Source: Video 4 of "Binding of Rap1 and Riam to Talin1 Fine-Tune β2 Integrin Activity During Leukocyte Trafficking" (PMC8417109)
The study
The authors ask how the adapter protein talin1 is brought to β2 integrins in blood cells. They compare wild-type mice, mice whose talin1 carries a mutated Rap1-binding site (Tln1 3mut), mice lacking the Rap1 effector Riam (Riam-/-), and double mutants (DM) with both changes.

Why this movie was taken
It is one of four representative intravital microscopy videos, one per genotype, of the cremaster muscle of living mice 2 hours after TNF-α injection into the scrotum to cause inflammation. By the order of the list (WT, 3mut, Riam-/-, DM), this file should be the double mutant; no label in the frames confirms it. Single greyscale panel, with no fluorescent marker mentioned; the vessels analysed were venules. Scale bar 30 µm. A clock at top left runs from 00:00 to 24:55; its units are not stated (seconds and fractions, or minutes and seconds).

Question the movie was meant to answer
How do leukocytes in the vessel behave with respect to its wall, and how fast do they move?

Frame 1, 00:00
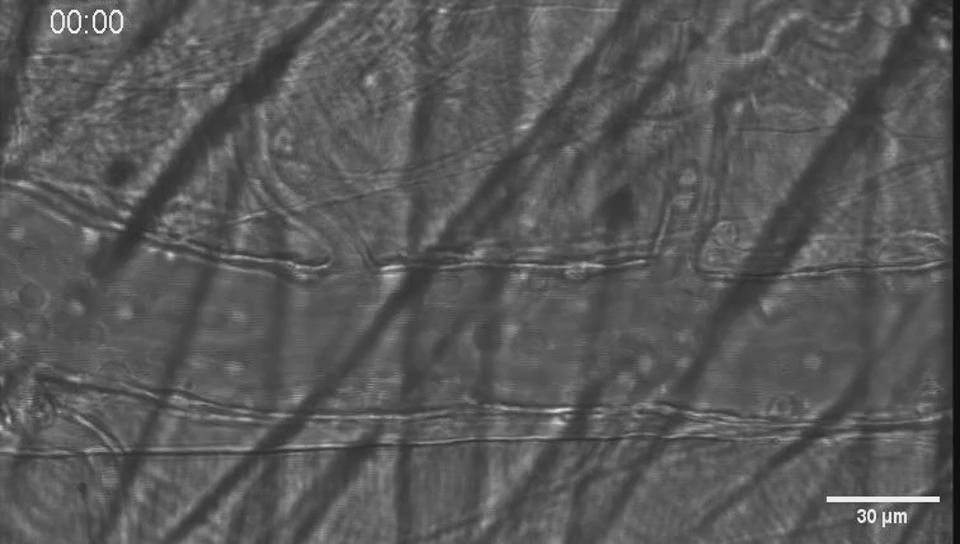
The venule drains inflamed cremaster muscle, where two hours of TNF-α should have led its endothelium to display selectins, chemokines and ICAM-1. In such vessels, leukocytes normally roll on selectins. Rolling contact and chemokines then activate β2 integrins: Rap1, directly or through Riam, brings talin1 to the integrin tail, and LFA-1 and Mac-1 grip ICAM-1, so cells slow, arrest and crawl. If this is the double mutant, both routes to talin1 are impaired while selectin capture should be largely spared. The test is therefore whether cells that touch the wall can slow and stop.

Here the vessel is perfused. Its lumen, roughly 40 µm wide between paired endothelial wall lines, is a featureless grey with fine streaks along its axis, as expected when red cells move too fast to be resolved. Two small side branches open into one wall, and muscle fibres cross the field obliquely. A few rounded cells about 7–8 µm across, probably leukocytes, stand out near the upstream or downstream end and along the walls, with smaller bright spots that may be leukocytes at other focal depths. Being resolved suggests they move more slowly than the blood, but one frame cannot separate rolling from arrest, or show flow direction. No dense layer of adherent cells lines the wall.

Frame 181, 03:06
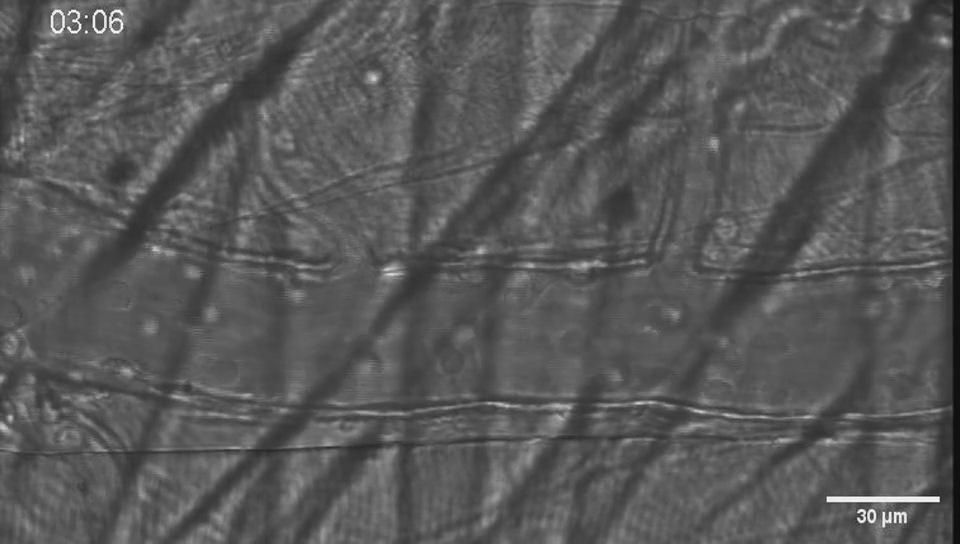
Leukocytes roll along the venule wall, and most do not hold on. The rounded cells seen over the lumen move from the first branch toward the second, so that direction is downstream. They mostly cover 8–29 µm/s, with a median near 14, if each clock step is one video frame of about 0.04 s. Two signs support that time base: the clock counts 25 steps for every 24 frames, and interlaced smears show cells moving measurably within one frame. The interval then lasts about 7.5 s and most of the starting cells leave within a few seconds. Steady progress, far slower than the streaming red cells, is what selectin rolling would give, much of it probably on the wall above or below the focal plane.

The row of cells in the second branch grows as others enter from the venule, travels away from it in single file at about 4–8 µm/s, and has left view by about 02:30. That branch therefore carries leukocytes out of this vessel, and the brief queue was not firm arrest.

A low profile on the wall opposite the branches and bright spots near the first branch persist; these could be a few adherent cells or endothelial bulges. Sparse arrest fits weak talin1-dependent integrin activation, but it does not prove it.

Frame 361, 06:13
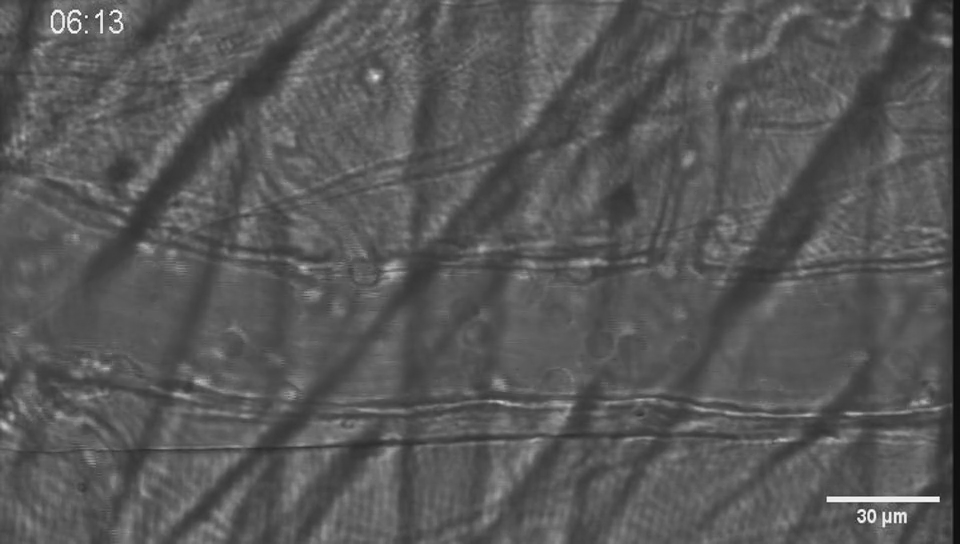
Leukocytes keep being captured, rolled along and released by the venule wall, with no sign that arrest is building up. Groups over the lumen, notably around 05:11, lose their arrangement within about a second because their members roll at different speeds, mostly 6–27 µm/s (taking 0.04 s per clock step). At 06:13 several rounded cells lie together mid-vessel and others sit at the mouth of the first branch and along that wall; followed into this frame, the mid-vessel cells are still moving. Most therefore roll on selectins, probably with β2 integrins too weakly activated, for lack of talin1, to turn contact into lasting grip. Rolling too fast to arrest, or too little chemokine, would look similar.

The elongated body in the second branch around 05:40 is two leukocytes touching in tandem. They separate as they move away from the venule; the leader is gone by 06:13, and the rounder body there is the follower. Slow passage through this outflow branch is again transit, not arrest.

The low profile on the opposite wall persists, so it remains a candidate adherent cell. The bright spots beside the first branch fade and return, making them weaker evidence for adhesion than I suggested.

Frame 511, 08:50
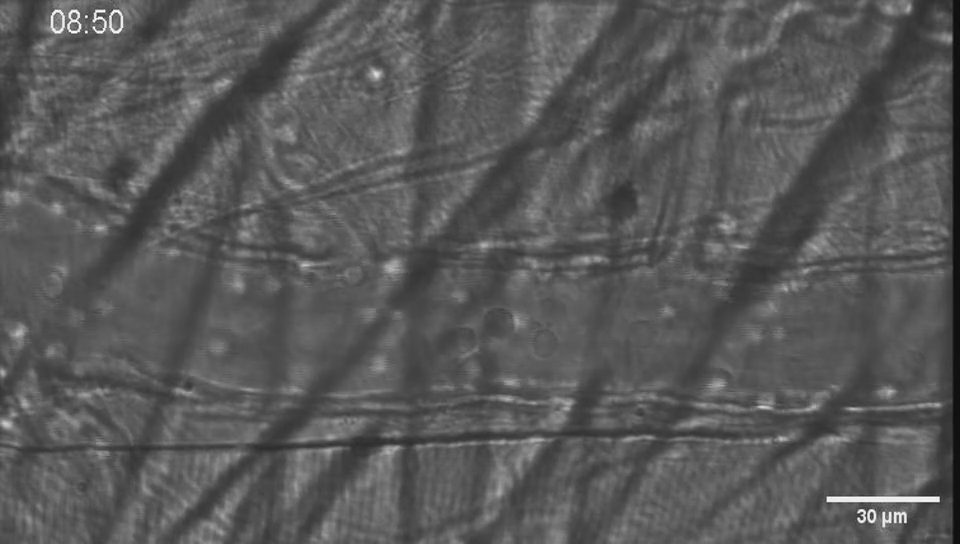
Leukocytes go on sampling the venule wall in passing waves, and captured cells are not accumulating. The cells grouped mid-vessel at 06:13 did not stay: their arrangement is gone by 06:38, and the three rounded cells there at 08:50 are probably new. Many more bright, out-of-focus bodies lie over the lumen at 06:38 and 07:07, fewer at 07:57, and more again at 08:50. The number in contact therefore fluctuates, probably with delivery and selectin capture, though shifts in focus also affect how many can be seen. Those that can be followed still roll downstream, mostly at 6–32 µm/s with a median near 18 (taking 0.04 s per clock step).

In the second branch, the earlier leukocytes move off and clear by about 07:00; others enter from the venule by 07:30, travel away from it one behind another, and are gone by 08:50. They pass through repeatedly without lodging.

The bright spot beside the first branch remains near the same place, stronger at 07:07–07:57; it could be one adherent cell or wall. Sparse arrest despite repeated contact still fits poor talin1-dependent β2 activation.

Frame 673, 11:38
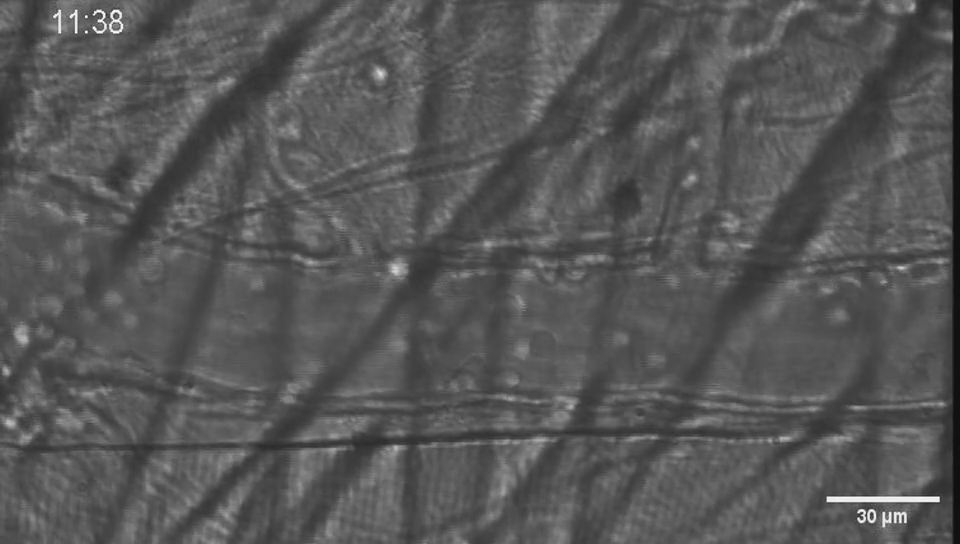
Leukocytes now line the branched wall beyond the second branch and creep along it rather than stopping. From about 09:15 several rounded cells hold a row there while advancing only about 3–6 µm/s (taking 0.04 s per clock step), several times slower than cells over the lumen. By 11:38 most have moved on and the row is thinner. Their slow, continuous progress suggests stronger selectin bonding or some residual β2 grip, or slower flow close to the wall. On the opposite wall near the upstream end another cell creeps at about 2 µm/s. Elsewhere leukocytes reach the wall and leave: the three rounded cells mid-vessel at 08:50 are replaced by 09:18 with a larger group, which also disperses. Comb-like, smeared edges show that these cells move within a single frame, as rolling cells would.

On the wall between the branches, two rounded profiles about 7 µm across now stand side by side without rolling. They are better candidates for firm adhesion than the bright spot beside the first branch, though endothelial bulges are possible.

The second branch again carries successive leukocytes away from the venule.

Weak talin1-dependent β2 activation would probably permit such occasional grip while most contacts fail.

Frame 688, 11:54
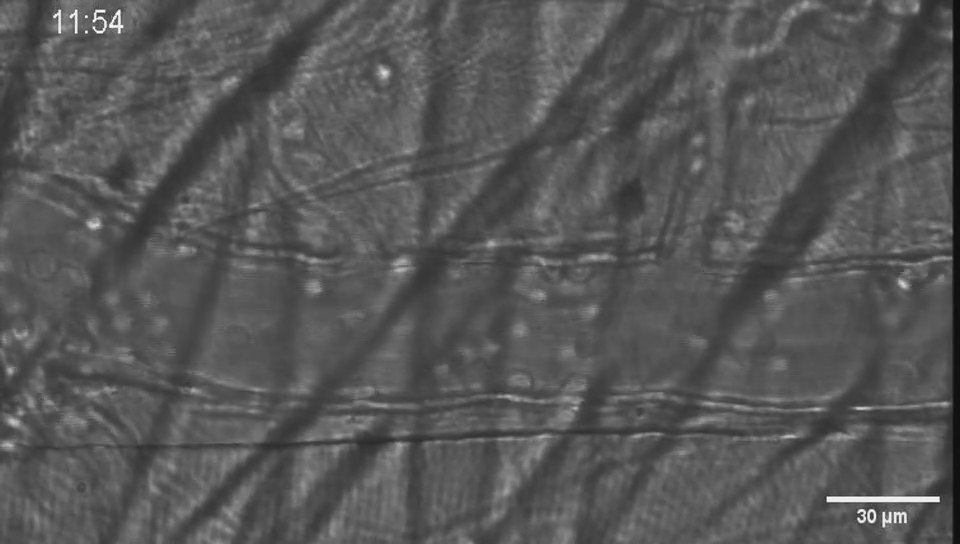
Leukocytes are rolling continuously along the wall, and single cells can be followed step by step. Three out-of-focus cells at the upstream end, near the first branch, keep their arrangement while advancing together about 7–8 µm downstream. A cell over mid-vessel covers about 18–20 µm without stopping. Such steady but unequal progress is what selectin bonds forming and breaking would give.

Taking 0.04 s per clock step, the interval lasts about 0.6 s and these speeds are about 12 and 30 µm/s. The slow rolling known from other work needs talin1 to extend LFA-1 (PMC9266208). Neutrophils that could not use talin1 well would be expected to roll faster, so most of these cells show little sign of integrin braking. Flow rate and selectin density also set rolling speed, so speed alone does not identify the defect.

The spot beside the first branch does not roll. Two bodies in the second branch shift only a few micrometres, away from the venule, so they travel much more slowly than the cells in the main vessel.

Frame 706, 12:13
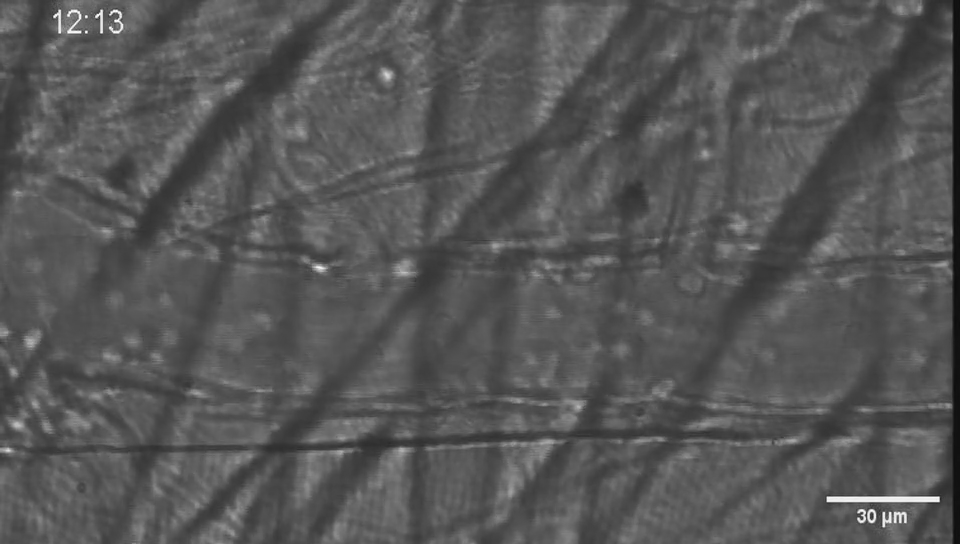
Leukocytes keep rolling downstream, but each with its own grip. At the upstream end, near the first branch, cells close together between about 12:00 and 12:13 differ widely: one barely advances (about 1–3 µm), another moves about 5 µm, two cover about 9 µm and one further along about 15 µm. Taking 0.04 s per clock step, this 0.5 s spans roughly 4 to 29 µm/s. Neighbours in similar flow probably differ because their selectin bonds, or any β2 integrin bonds, resist drag differently. The group therefore spreads out, and at least one member lurches forward near the end.

The near-stationary cell has not arrested: over the longer stretch leading here it creeps steadily at about 5 µm/s.

The spot beside the first branch and the body near the opposite wall scarcely move, and those in the second branch edge slowly away from the venule. Occasional grip among mostly rolling cells fits weakened talin1-dependent adhesion, without proving it.

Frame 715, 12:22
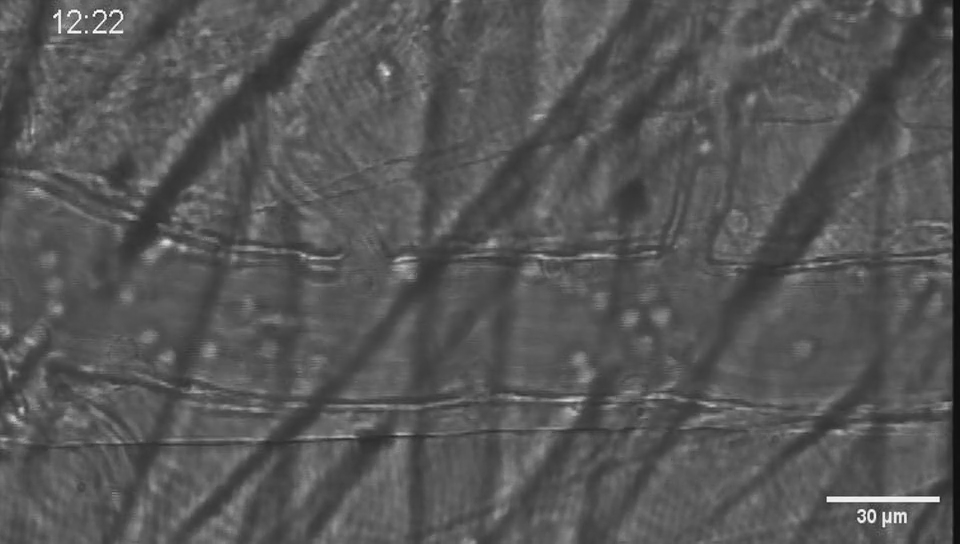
Leukocytes keep rolling downstream along the venule wall, and none clearly stops. A cell near the vessel's downstream end advances about 9–10 µm in even steps, roughly 26 µm/s if each clock step is 0.04 s. Several cells near the upstream end and the group below the second branch move only about 3–5 µm, or 8–14 µm/s, so the spread in grip continues, probably reflecting differing numbers of selectin bonds or weak β2 engagement. The near-stationary cell also creeps onward, which favours slow rolling over arrest. More cells seem to be present largely because focus shifted, sharpening the walls and the rolling cells together.

That sharper view changes the adhesion candidates: the bright spot beside the first branch resolves into the wall's lip, so it is probably endothelium. A rounded body lies just outside the second branch's wall, perhaps an emigrated leukocyte or resident tissue cell. Inside that branch, leukocytes edge further from the venule, by about 2 µm, so they are in slow transit rather than lodged. Evidence for firm arrest is therefore thinner, though this 0.4 s interval is too short to exclude it.

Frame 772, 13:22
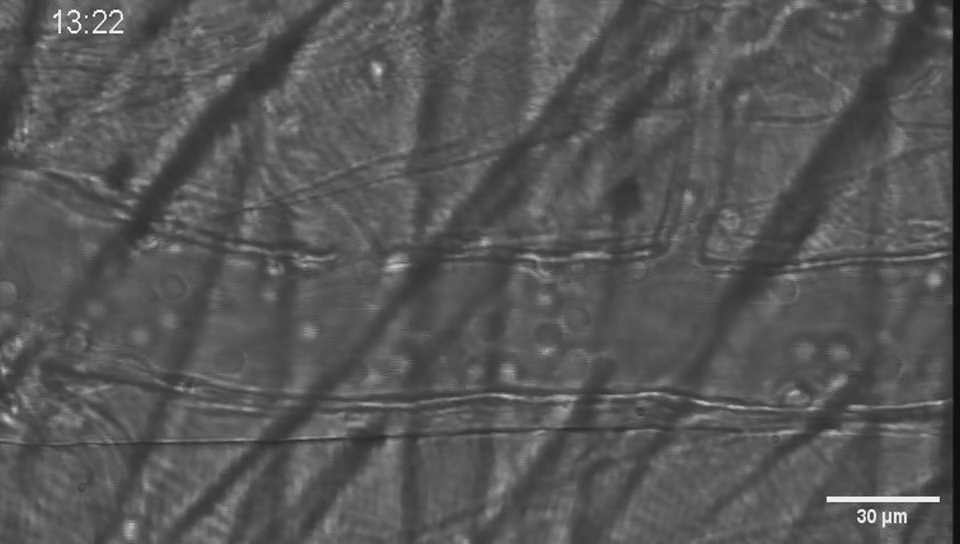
Leukocytes keep flowing past on brief adhesive contacts, and the population on the wall turns over within this one clock unit, about 2.4 s if each step is 0.04 s. The group below the second branch breaks up; a similar group lies near the downstream end by 13:22, roughly 45–50 µm on. If these are the same cells, which I cannot confirm, they averaged about 20 µm/s, within the range of cells that can be followed. Cells also pass in profile along the branched wall upstream of the first branch: they line up briefly, then continue downstream, as selectin rolling would allow.

The leukocytes in the second branch did not lodge: they move away from the venule and leave view, and the body nearer the mouth at 13:22 is a successor that has just entered from the venule.

A low profile on the wall between the branches and the rounded body outside the second branch stay put after allowing for tissue shift. The first could be spread adherent leukocytes or endothelium, so arrest remains sparse and unproven.

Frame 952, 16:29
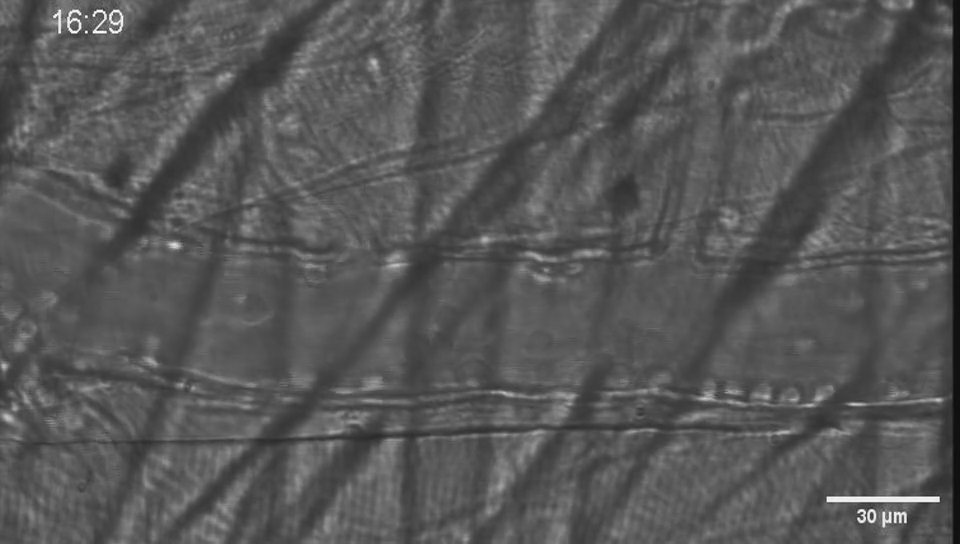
Leukocyte contact with the wall opposite the branches becomes prominent as cells slow there without stopping. By 16:29 five or so rounded cells stand nearly side by side toward the downstream end, about 8 µm apart. Cells reach this stretch at about 30 µm/s and slow to roughly 8–17 µm/s (taking 0.04 s per clock step), so they bunch into a queue. Of the cells seen there at 15:58, the slowest is still at the head of the row after advancing about 10 µm, while the others have passed and been replaced. A local patch of selectin or chemokine, slower flow past the second branch, or crowding could each brake them; the frames do not say which. Focus near the vessel's midplane may exaggerate the shift from lumen to wall.

Comb-edged cells upstream on the same wall show that contact with it does not itself stop them. The cells' still-rounded shape gives no sign of the spreading that strong β2 adhesion would promote.

The leukocytes in the second branch move away from the venule and are gone by about 14:55. The profile between the branches persists as two adjoining rounded outlines that draw slightly together. Such change of shape in place favours adherent cells, although a bulging endothelium is possible.

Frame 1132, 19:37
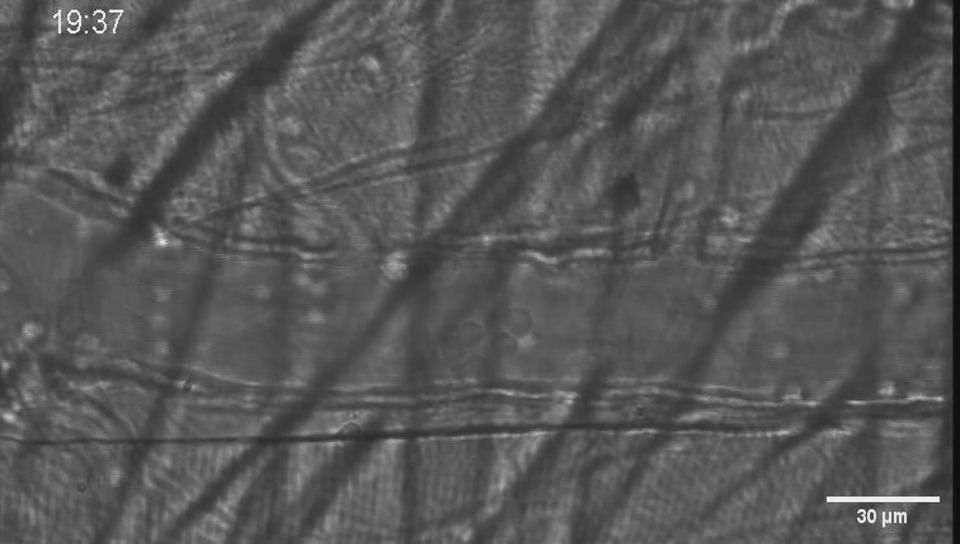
One leukocyte at the first branch slows almost to arrest, while the queue on the opposite wall rolls away. The slow cell, about 8 µm across, enters the branch mouth about 16:33, creeps about 12 µm to the downstream lip by 18:23 at under 3 µm/s (taking 0.04 s per clock step), then moves less than 1 µm by 19:37. Other rounded cells pass behind it or join briefly. Its gradual braking is what growing β2 grip would give, though slow flow at the branch corner could also hold it. It is now the best case of a leukocyte losing speed on this endothelium.

The row of five opposite the branches proves transient and has rolled off by about 18:00; later only small, changing groups stand there, with two rounded cells about 25 µm apart at 19:37. Selectin capture continues: cells over the lumen are replaced in every sample, and two outlined cells about 8 µm across now lie mid-vessel.

The two profiles between the branches draw together under one pale lumen-side outline. The second branch carries further leukocytes away from the venule and takes in another by 19:37. Mostly failed contact, with one near-arrest, still fits weak rather than absent talin1-dependent β2 activation.

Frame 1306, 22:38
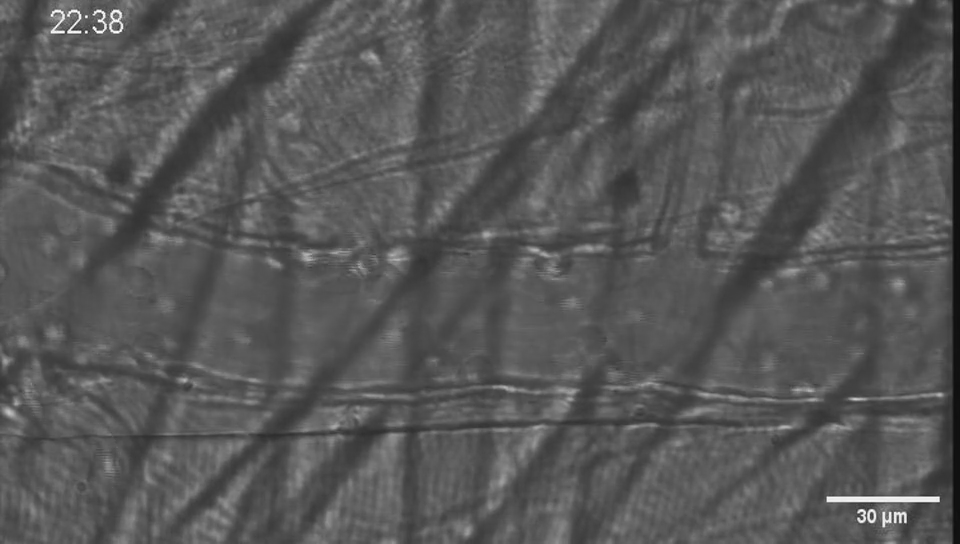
Leukocytes keep exchanging on the venule wall, and one near-arrested cell stands out against that turnover. The leukocyte tucked against the first branch's downstream lip stays put until about 20:40, some 2.5 s further on at 0.04 s per clock step. Its outline then merges with the shadow of a muscle fibre, so the frames do not show whether it detached, crept on or flattened. Other outlined cells cross the same mouth at about 15 µm/s without stopping, some with comb edges, so the position alone does not hold cells there. The difference probably lies in each cell's bonds, or in how close it comes to the corner.

The pair on the wall opposite the branches and the two outlined mid-vessel cells leave. A new outlined pair near the upstream end at 22:07 has lost that arrangement by 22:38.

The low profile between the branches, now a single rounded outline, shows a clear lumen-side edge by 21:38 and at 22:38. It remains the most persistent adhesion candidate, although a wall bulge is possible.

The second branch takes successive leukocytes away from the venule, then is clear at 22:38. This persistent turnover remains compatible with weak talin1-dependent β2 activation, without identifying the genotype.

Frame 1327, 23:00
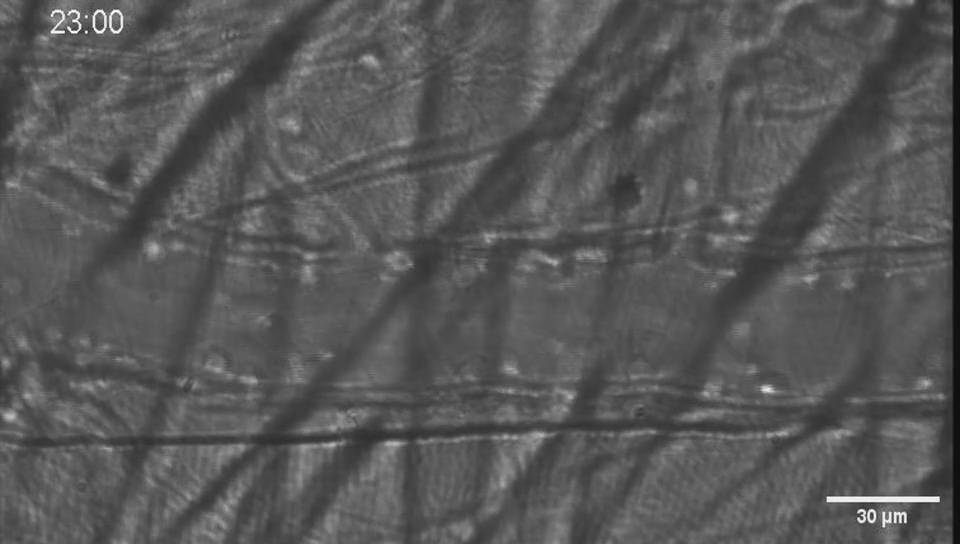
Leukocytes are rolling along both walls near the downstream end, with very different grip. On the opposite wall, one cell advances about 13 µm between 22:50 and 23:00, and another ahead of it about 10 µm. In the same interval, two rounded cells on the branched wall just past the second branch creep only about 3 µm. The second branch's lip scarcely shifts, so this is cell movement. Taking 0.04 s per clock step, these speeds are about 25–33 versus 8 µm/s.

The slow pair could pass for arrested in a brief view, but both keep moving downstream; perhaps they have more selectin bonds or some residual β2 grip, or meet slower local flow, since the second branch diverts part of the stream. Rolling without a stop fits weakened talin1-dependent adhesion, but does not identify the genotype.

More cells stand in profile at 23:00 partly because focus changed. A leukocyte enters the second branch from the venule, while the profile between the branches stays put.

